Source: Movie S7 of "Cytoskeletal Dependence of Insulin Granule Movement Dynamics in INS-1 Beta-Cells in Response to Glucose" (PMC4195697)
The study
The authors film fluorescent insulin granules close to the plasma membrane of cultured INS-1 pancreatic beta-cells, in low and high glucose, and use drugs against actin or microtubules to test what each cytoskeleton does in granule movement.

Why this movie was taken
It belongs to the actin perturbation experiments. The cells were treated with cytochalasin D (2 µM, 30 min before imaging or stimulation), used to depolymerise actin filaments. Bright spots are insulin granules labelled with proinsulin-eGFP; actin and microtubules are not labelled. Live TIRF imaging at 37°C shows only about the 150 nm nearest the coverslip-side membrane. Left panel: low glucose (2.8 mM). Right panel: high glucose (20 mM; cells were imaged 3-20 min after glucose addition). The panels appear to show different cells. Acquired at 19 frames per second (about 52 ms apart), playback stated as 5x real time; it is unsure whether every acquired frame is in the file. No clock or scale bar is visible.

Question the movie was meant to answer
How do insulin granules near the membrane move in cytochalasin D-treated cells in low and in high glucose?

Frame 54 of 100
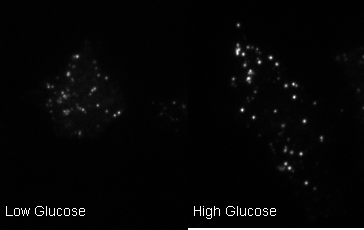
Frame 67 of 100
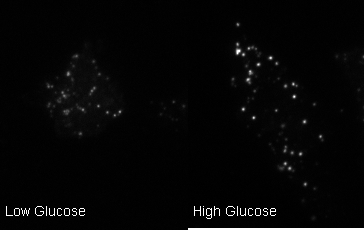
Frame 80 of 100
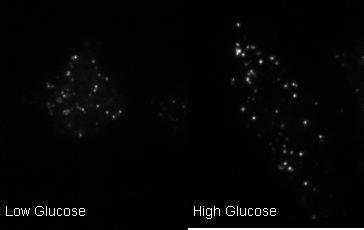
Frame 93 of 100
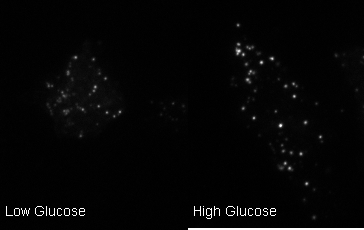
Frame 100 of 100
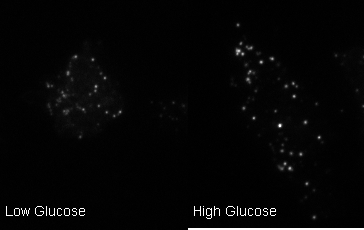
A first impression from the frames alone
A dim, diffuse granule becomes the brightest spot in the cell within two frames and stays bright. Seen: a faint blurred granule present at frame 80 is replaced by frame 83 (by frame 82 in my notes) by a compact, saturated spot about one granule width away, with at least sixfold more signal. It stays bright and nearly still to frame 100, while other granules have lost about 40% of their signal. Known: TIRF signal rises steeply as a granule nears the membrane, and eGFP is partly quenched in an acidic granule lumen. Inference: one option is a fast final approach and capture. Such a granule would have been less bleached while deep, which could explain why it outshines its peers. The other option is a narrow, cargo-retaining pore that neutralises the lumen. The sideways shift favours arrival, and the lack of any cargo cloud argues against full release. The speed, size and hold are unusual for this movie.

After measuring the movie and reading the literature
Hovering insulin granule snaps onto the cell membrane
In one cell, a dim, slightly blurred insulin granule moves about 0.4 micrometres sideways, sharpens and becomes about five times brighter within two frames, then stays put, which is best explained by the granule dropping onto the membrane rather than opening to release its cargo.

Insulin granules must reach the inner face of the plasma membrane before they can release hormone. In this film of a cytochalasin-treated, glucose-stimulated cell, one granule appears to make that last step. It is one event in one cell, and the tests that would settle its cause (a pH-insensitive tag, a membrane marker, unclipped data) cannot be run here.

Up to frame 80 it is dim and slightly blurred. In frame 81 it is brighter, tighter and shifted; in frame 82 it is the brightest compact object in the cell. Summed light rises 5.2-fold, fitted width falls from 1.53 to 1.22 pixels and the centre moves 2.9 pixels, about 0.4 um. It then holds within about a pixel for 19 frames. The first reader's 'sixfold' is right for peak height and a little high for total light. Neighbours are steady, no frame repeats, the old site empties, and frame 81 is not a mix of before and after. The observation stands.

Arrival explains the sideways step, the sharpening and the hold. It also needs no extra chemistry: the granule is 1.1-1.5 times as bright as six isolated peers at the start of the film, before they lost 33-57%. Some measurements weaken the case. In frames 58-61 the object was already nearly as sharp while still dim, and width tracks brightness only weakly before the event. A cargo-retaining pore opening on arrival therefore remains possible. A fusion-like flash in Movie S6 widens, stays in place and vanishes, unlike this event, but it is a single comparison and would not represent a retained-cargo pore. I put arrival at about 80% and a pore at about 10%.

Earlier frames hint at stepwise changes in depth, dimming to a ring near frame 8 and returning between frames 37 and 38. A faint neighbour makes identity uncertain.

None of four other movies opened showed the full combination. Untreated Movie S1 has one partial likeness with uncertain identity; a Movie S8 candidate sharpens but loses light. Not every detector hit was inspected. Nothing here shows that actin loss or glucose caused the event.

The paper tracks granules only sideways and excludes out-of-focus ones. Its Figure 6A draws a short 'diffusive-like' track at this position, so the granule was probably tracked without its arrival being remarked on. Arrival, brief visits and docking in the TIRF layer are well described. This is a clear but ordinary example of a known process.

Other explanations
1. Narrow cargo-retaining pore with lumen neutralisation, alone or on arrival: about 10%. For: fast lasting brightening, no cloud; dim object already fairly sharp in frames 58-61; final total slightly above every isolated unbleached peer followed (1.1-1.5x). Against: dequenching does not move a spot 2.9 px, and unbleached peers are nearly as bright. The one fusion-like flash used for contrast (S6, frames 31-35, n = 1, itself not proven to be fusion) stays within 0.2 px, brightens 2.7x, widens 0.95 to 1.27 and vanishes; it would not represent a pore that retains cargo.
2. Two objects, dim one leaving as a bright one arrives: about 7%. For: continuity rests on one intermediate frame. Against: old flank empties, frame 81 lies between.
3. Local movement of the membrane toward the glass: about 2%; a dim neighbour less than 10 px below does not brighten.
4. Acquisition, focus or splice artefact: under 1%.
5. Full fusion with a hidden cloud: under 1%; the annulus at 5-8 px goes only from about 6 to 7 grey levels and stays there.

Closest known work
PMC9478610 (opened, passages), nearest: review of insulin granule mobility; arrivals and departures reflect motion in z, turnover is continuous, 82% of granules present under 1 s, 16% for 1-25 s, 2% longer. Same: granules enter the TIRF layer and some stay. Differs: population rates, no single focus-in event with actin depolymerised.
PMC13452794 (opened, passages): newly arrived granules 'visit' or dock, traces aligned to arrival at 1 s intervals; Munc18 knockouts.
PMC3349663 (opened, passages): axial position of dense-core vesicles from TIRF brightness; calcium and docking.
PMC3237607 (opened, passages): vesicle arrival and fusion in PC12 cells with and without latrunculin.
PMC10641669 (abstract opening only): disrupting actin enhances glucose-stimulated insulin secretion.
Left as new: only the fine detail of one event (about 5x in two frames with a 0.4 um shift).

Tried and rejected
Frame-81 mix of before and after (rejected). Persisting second object (rejected). Global focus or lamp jump (rejected). Cargo cloud (rejected). Whole-cell bleaching sum unusable because background subtraction went negative; isolated peers used instead, one of seven chosen peers failed to track. Fits in frames 8-37 wandered to a lower neighbour (y 128-134), so depth there is not claimed. The detector ranked the S7 event first in its movie (2.1 typical spots), but S1 and S8 have larger normalised gains (up to 2.97 and 2.81), many in crowded areas and not all inspected; the S7 event is therefore not shown to be unique. S8 as a repeat was rejected because its total falls.

